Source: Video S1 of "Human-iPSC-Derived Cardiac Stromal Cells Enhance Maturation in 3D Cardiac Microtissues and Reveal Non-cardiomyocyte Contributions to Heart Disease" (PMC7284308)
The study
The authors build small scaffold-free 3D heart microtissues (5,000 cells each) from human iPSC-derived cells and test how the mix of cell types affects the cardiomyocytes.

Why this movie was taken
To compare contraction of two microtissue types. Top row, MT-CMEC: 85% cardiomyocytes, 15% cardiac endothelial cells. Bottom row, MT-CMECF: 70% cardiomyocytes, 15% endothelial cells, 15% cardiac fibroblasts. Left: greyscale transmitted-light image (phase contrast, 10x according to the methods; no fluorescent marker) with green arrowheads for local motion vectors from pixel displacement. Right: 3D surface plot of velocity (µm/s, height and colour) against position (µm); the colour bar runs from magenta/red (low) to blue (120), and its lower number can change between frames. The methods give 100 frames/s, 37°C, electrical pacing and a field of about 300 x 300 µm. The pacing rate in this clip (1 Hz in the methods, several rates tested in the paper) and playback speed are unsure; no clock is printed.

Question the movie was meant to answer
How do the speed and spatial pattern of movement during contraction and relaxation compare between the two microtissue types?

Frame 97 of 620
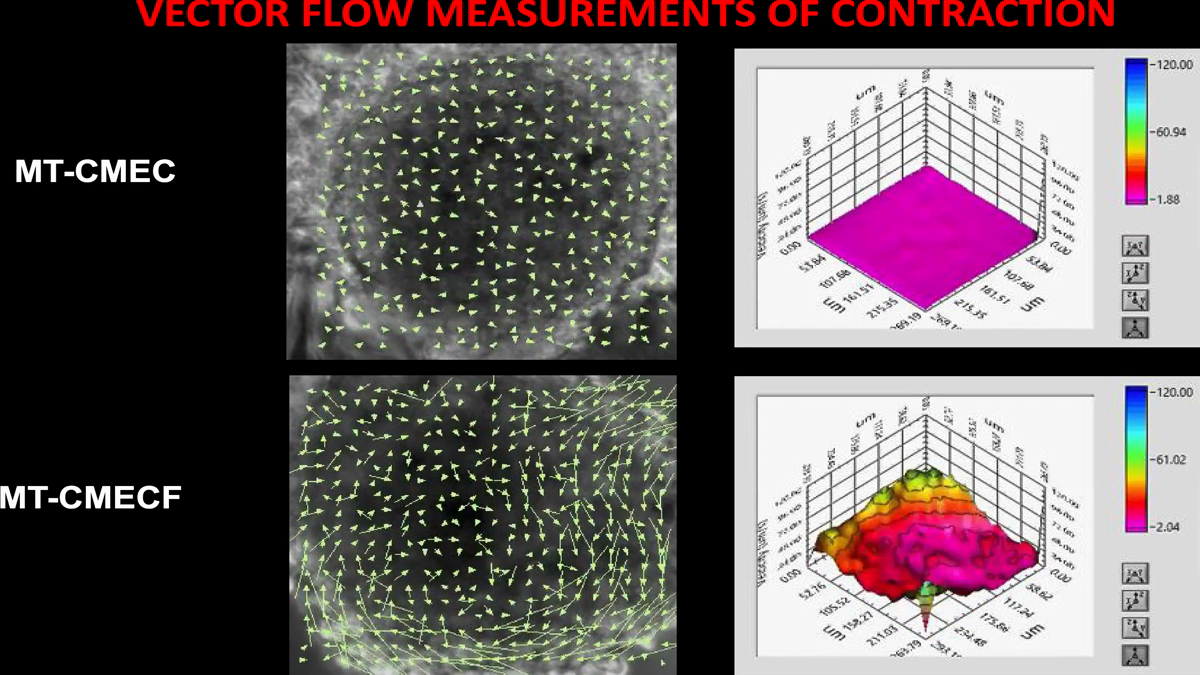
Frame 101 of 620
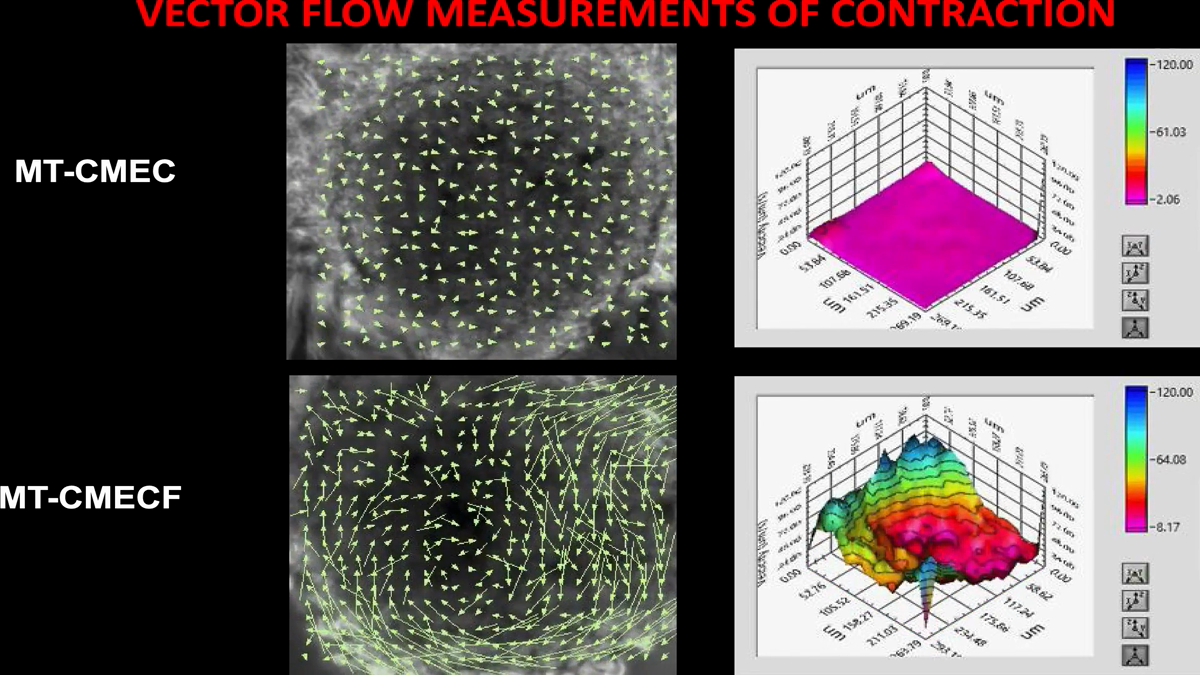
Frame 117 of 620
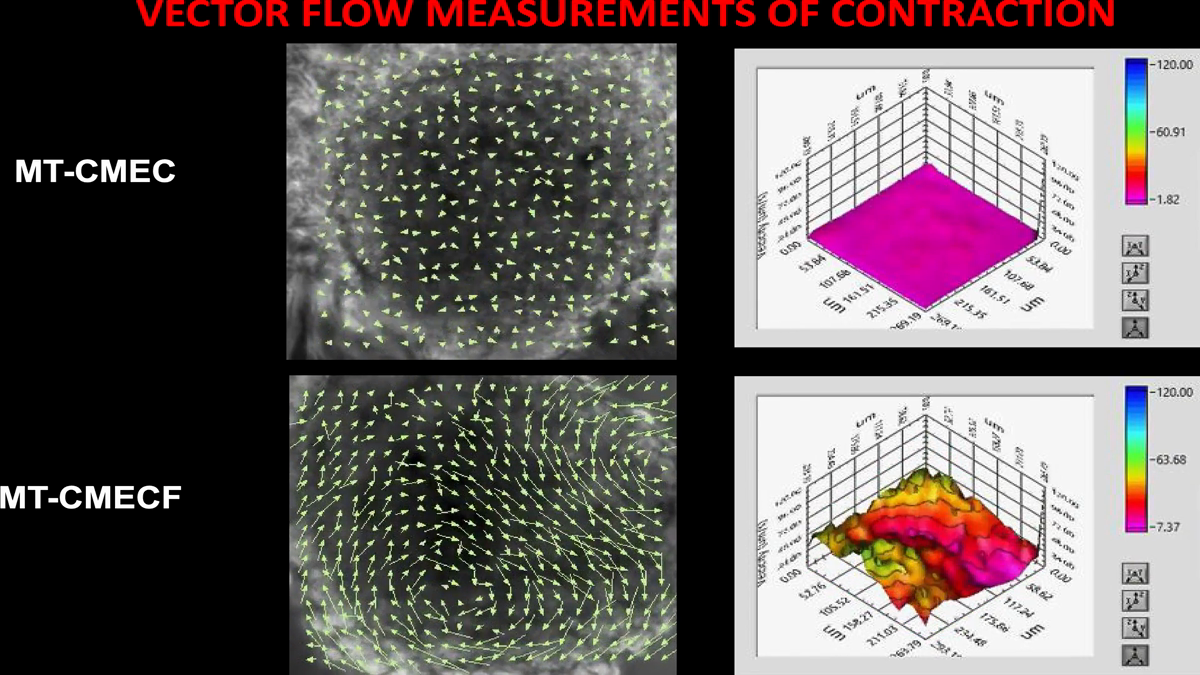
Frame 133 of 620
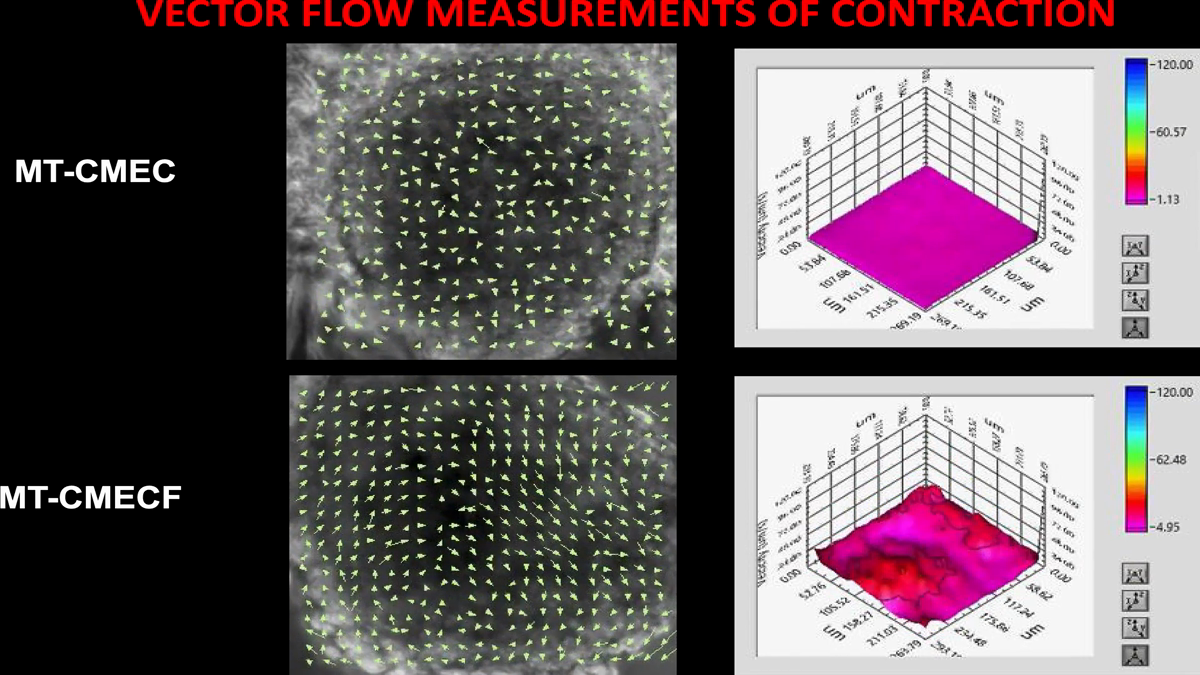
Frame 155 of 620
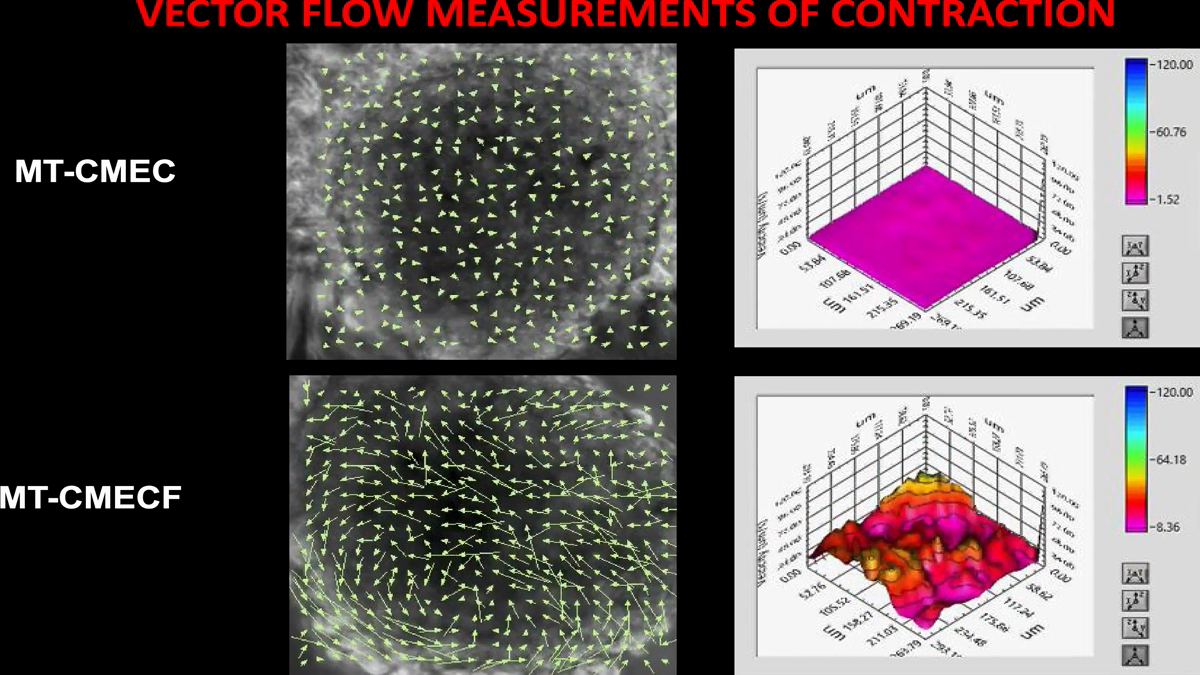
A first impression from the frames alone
Movement modes unwind in reverse order: circulation comes first in contraction and leaves last in relaxation, while the sideways shift comes late and leaves first. Seen: in shortening, vectors first slide along the flank and lower rim around a slow core (97-106, 385-391). Only later do they tilt across the flank as a sideways shift (117-133, 405-424). In recoil the flank first crosses back inward (155-163, 442-445), with some rim motion already present, and then circulation around an off-centre pivot dominates (177, 457-469). Inference: this is roughly last-in, first-out. If regions were simply activated in sequence with similar beat durations, the first to start should also be the first to finish. Reverse order instead suggests that shape follows a single activation level along a nearly reversible mechanical path, with an easily turned swivel and a stiffer shear added at high tension. The pattern repeats about 290 frames later. The notes describe each phase but do not draw this conclusion.

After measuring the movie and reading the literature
Heart tissue's edge moves first, returns last
In 2 of 2 beats of one lab-grown heart microtissue, sliding along the rim starts before and ends after a sideways shift of one flank, but swirling lasts through the whole beat and the movie cannot show why the order reverses.

A heart microtissue containing fibroblasts swirls as it beats, and one flank also shifts sideways. The first reader proposed that these movements undo themselves in reverse order because one activation level drives a reversible mechanical path. The tests that could decide the cause, calcium or voltage mapping and graded myosin inhibition, cannot be run on this movie. What follows concerns order only, in one tissue and two beats.

I decoded the arrows and separately tracked the grey image with arrows masked. In 2 of 2 beats the lower rim moves before the right flank goes sideways (half completed at frame 104 against 114; 394 against 405), and the flank returns before the rim (158 against 165; 449 against 454). Plotted against each other, contraction and recoil nearly coincide (loop area 0.00 and 0.06). In the grey image the flank makes a detour in contraction and a similar detour back, though with few points and an offset at the turn-around. Whole fields favour reversal in 2 of 2 beats; the one MT-CMEC pair tested does not.

Much speaks against the wider claim. Rotation persists to the end of contraction. Only sideways flank motion is late; vertical flank motion keeps time with the rim. Three of four tracked patches move together, so there is no rim-wide order in the grey image. The whole-field mirror is about 0.35, against 0.45-0.62 for the same phase in successive beats. Arrow totals do not close, and the rim-left arrow loop is wide, though I think that is a decoder fault. Video S2, apparently the same tissue upside down, ends contraction with a vortex but begins recoil with cross-flow. So one pair of regional movements reverses, not the whole deformation.

Two causes remain close. The right lower rim stays displaced for 70 frames at half height in both beats against 56-60 elsewhere, so regions may hold contraction for different times (about 40%). A shared mechanical path (about 35%) predicts the same rim-flank curve. Attachment or out-of-plane roll is also open.

There is no independent repeat. Video S2's CMFs panel is nearly identical to its CMECF panel in 7 of 7 frames, a caution for anyone using it as a comparison.

The paper, including Fig. S4E, reports speed and coordination, not this order. The nearest paper opened maps contraction and relaxation order in hiPSC-CM sheets. What is left as new is small: a nearly closed rim-flank path in one 3D tissue, cause unknown.

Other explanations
1. One shared activation level moving an uneven tissue along one mechanical path (first reader), about 35%. FOR: rim-flank loops 0.00 and 0.06; flank goes out and back on a similar curve; three patches move together. AGAINST: full-field mirror only 0.34-0.37; flank offset at turn-around; Video S2 turn-around not mirrored. Regional durations predict the same rim-flank path, so the two are not separated.
2. Geometry: attachment, out-of-plane roll or tilt seen in one plane, about 20%. FOR: MTs were seeded on Matrigel-coated plates with coverslips, the field cuts the tissue, motion is rotational. AGAINST: no direct evidence; untested; compatible with rival 1.
3. Optical-flow or display artefact, about 5%. FOR: Horn-Schunck smoothing, clipped and overlapping arrows, totals that do not close, a few repeated frames. AGAINST: flank reversal seen in masked grey-image tracking; same-phase control between beats gives a clear diagonal.
4. Simple propagation with equal local durations: disfavoured for this rim-flank pair only, since recoil area is 0.25 and 0.32, not near 0.75.

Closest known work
Nearest: PMC7511828 (opened, excerpts), motion vectors in hiPSC-CM monolayers. SAME: spatial order of contraction and relaxation by optical motion; in spontaneous sheets contraction starts at multiple sites and relaxation at the geometric centre, so orders differ. DIFFERS: 2D; with pacing both waves spread from the stimulated site; no comparison of rim sliding with flank shift along one path. Left as new: a near-closed rim-flank path with reversed order, in 2 beats of one 3D microtissue.
PMC4177166 (opened, excerpts): torsion-volume hysteresis area in human left ventricle, the same kind of contraction-relaxation loop; whole heart, loop 0.079 in controls and 0.11 in hypertension.
PMC3792354 (opened, excerpts): inverse relation of activation time and action potential duration; electrical, gives the rival mechanism.
PMC8859439: only abstract opening seen in searches, reversed apico-basal relaxation sequence in long-QT carriers; not opened.
PMC7284308: source paper, opened.

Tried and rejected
Affine decomposition as main proof: rotation does not separate in time from the shift, and dilation is biased by arrow clutter. Left-side arrow loop (0.36, 0.23), against the claim: discounted because its totals do not close while grey-image displacement does. Tracking of 'right' and central 'rim' patches: low correlation or search-limit hits at -14 px. Video S2 as replicate: apparently same tissue, with near-identical CMFs and CMECF panels. Timing in ms: S2 has a clock, about 3.3 ms per video frame; S1 has none, so pacing rate is unknown. Not run: rim-flank test in MT-CMEC, and its second pair, whose recoil falls after the movie ends. First difference script ran out of memory, redone; first displacement script failed, redone in a check.

